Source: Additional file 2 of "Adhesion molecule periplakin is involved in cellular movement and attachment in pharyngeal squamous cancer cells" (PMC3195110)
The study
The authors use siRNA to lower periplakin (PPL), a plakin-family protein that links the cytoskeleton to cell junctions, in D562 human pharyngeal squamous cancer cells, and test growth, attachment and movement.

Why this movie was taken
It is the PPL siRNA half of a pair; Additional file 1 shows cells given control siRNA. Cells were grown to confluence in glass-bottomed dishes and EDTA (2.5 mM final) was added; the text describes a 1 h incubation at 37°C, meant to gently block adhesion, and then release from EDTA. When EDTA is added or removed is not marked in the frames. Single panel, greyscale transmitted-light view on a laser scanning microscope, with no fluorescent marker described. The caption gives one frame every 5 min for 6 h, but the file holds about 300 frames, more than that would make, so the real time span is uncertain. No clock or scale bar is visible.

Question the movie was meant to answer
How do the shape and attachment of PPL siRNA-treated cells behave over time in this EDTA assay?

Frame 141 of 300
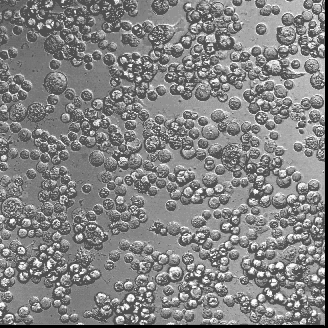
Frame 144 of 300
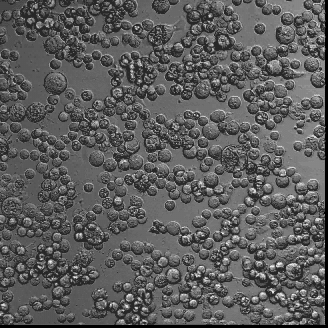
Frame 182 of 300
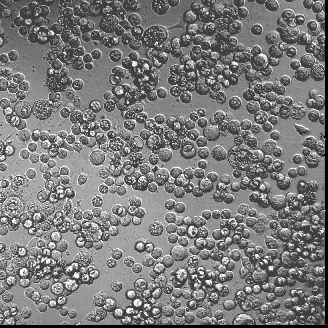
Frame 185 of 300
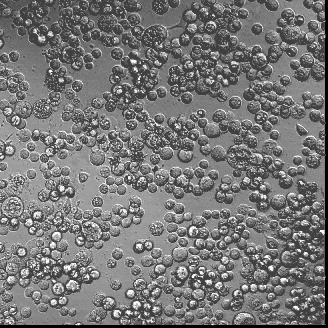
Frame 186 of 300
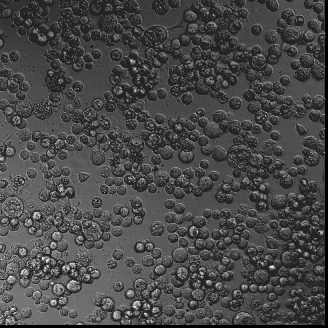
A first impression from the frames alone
Row of small dark pieces draws together into a spindle, then a wedge, then one small stable sphere. Frames: separate dark specks appear around frames 141 to 154, form a beaded line by 163 to 171, become a spindle by about 180, a wedge by 185, and a small round body by 197 to 201 that remains near this site. Inference: one thinly drawn cell may have beaded along its length, as membrane tubes under tension can, and then pulled its beads back into one body. That would make apparent fragmentation reversible in an unanchored cell. Alternatives are apoptotic bodies or migrating fragments that stick together. The ordered sequence from scattered to compact is the reverse of ordinary breakup.

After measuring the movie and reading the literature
A cell breaks up, then pulls together again
One round cancer cell suddenly bubbled and came apart into four or five visible pieces, which then drew back into one small round body; three other cells in the same film also bubbled or lobed and became one body again, and two of those ended as pale swollen shells, which suggests a dying sequence rather than recovery.

What cannot be tested comes first: the movie has no membrane, nuclear or death marker, and my image test for hidden threads failed its own control. Membrane continuity, true fusion and survival are therefore open.

The reported sequence is real and begins earlier than the first reader saw. A smooth round cell is intact at frame 120 and lobed at 121. By about 137 it has separated into a main body and satellites, which are the dark specks in the original note. So the pieces came from one cell that blebbed apart, not from a long thin cell that beaded. From 138 to 160 the pieces stay close and turn tapered. A chain forms at 161-167, briefly touching a neighbour; the lower piece joins at 168-172; and the joined spindle shortens to a wedge and a small round body that stays put to frame 300. Drift, repeated frames and splices do not explain it.

Three other cells, found by eye in chosen windows, help to read it. Each is smooth, then blebs within two frames, then becomes one compact body again. One first throws out long streaks that shorten into the cell; two end as pale, swollen, granular bodies. Lobing and re-rounding was thus seen in four of four cells followed, but separation with visible gaps in only one, and swelling in two. A fifth lobing cell was ambiguous. These are selected cells, so no rate follows.

I infer that a dying sequence is likelier than recovery, and that contraction along thin links is somewhat likelier than re-fusion. Evidence against is real: the reported cell did not swell; the paper reports no rise in apoptosis; no bridge to the lower piece was visible in 10 of 10 frames although streaks were visible in another cell; and matching areas do not prove conserved material, since an intact-looking neighbour nearly doubled by the same measure.

The paper does not describe this. The phenomenon is known: fragments of HeLa and H446 cells rejoin after a death stimulus is removed (PMC6170572), apoptotic blebs of cancer stem cells fuse to rebuild cells (PMC4979437), and Neuro-2a fragments coalesce independently of caspases (PMC10329692). Only the setting and the detailed sequence are new.

Other movies gave 0 of 3 but were not an adequate test, so nothing links this to periplakin. Membrane and nuclear dyes, annexin V and a caspase reporter at higher magnification would decide.

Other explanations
1. Separate apoptotic bodies that fused back, as in anastasis or the blebbishield programme. For: precedent; no visible bridge to the lower piece; smooth single end body. Against: no marker, and no respreading or sphere growth seen. About 0.25.

2. Separate bodies that only stuck together. For: one chain touched and left a neighbour (163-170). Against: the outline becomes a smooth spindle, then a sphere. About 0.15.

3. Pieces of several cells, or drifting debris. Against: followed frame by frame from one smooth cell. About 0.05. Gain from or loss to the touched neighbour is not excluded.

4. Reversible blebbing of a live cell. For: shape alone cannot distinguish it; caspase-independent coalescence is published; the reported cell did not swell. Against: two similar cells in this film ended as swollen granular bodies. About 0.3 (concerns cell fate, so overlaps with 1-2).

5. Focus, drift or splice. Not supported by registration or frame differences.

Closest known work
NEAREST: PMC6170572 (opened, passages), 'Reunion after formation of apoptotic bodies': HeLa fragments coalesce after staurosporine washout, and H446 after ethanol. Same: pieces of one cell rejoin in DIC time-lapse. Differs: drug given and removed, with recovered morphology.

PMC4979437 (opened, passages): blebbishield programme, apoptotic blebs of cancer stem cells fuse to reconstruct cells. Same: reassembly after apoptotic blebbing in cancer cells. Differs: leads to sphere formation and transformation, not seen here.

PMC10329692 (opened, passages): apoptotic-body-like structures of Neuro-2a coalesce after ethanol removal, before cytochrome c release and not blocked by a caspase inhibitor.

PMC4490561 (opened, passages): beaded protrusions of dying monocytes that shear off; not found in squamous cells. Breakup, not reassembly.

PMC12610564 (opened, passages): review of recovery after apoptotic bodies. PMC6288192 (opened, passages): apoptosis followed by secondary necrosis.

LEFT AS NEW: only the setting (EDTA-detached, PPL siRNA D562 cell, no death drug) and the frame-by-frame sequence through a tapered spindle.

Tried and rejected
Gradient and noise-scaled segmentation merged neighbours or speckled. In several frames (e.g. 141-142, 163-167) pieces merge with neighbours in the segmentation and were not used. Area conservation was withdrawn as support after the neighbour control rose from 58 to about 105 px. Link profile and ridge tests were inconclusive. Automatic search for repeats gave no output, then proved non-specific. My earlier statement that no repeat was found was corrected after viewing three windows. The lobing cell at 93-107 is ambiguous. A lower-left spindle is an ordinary cell elongating.

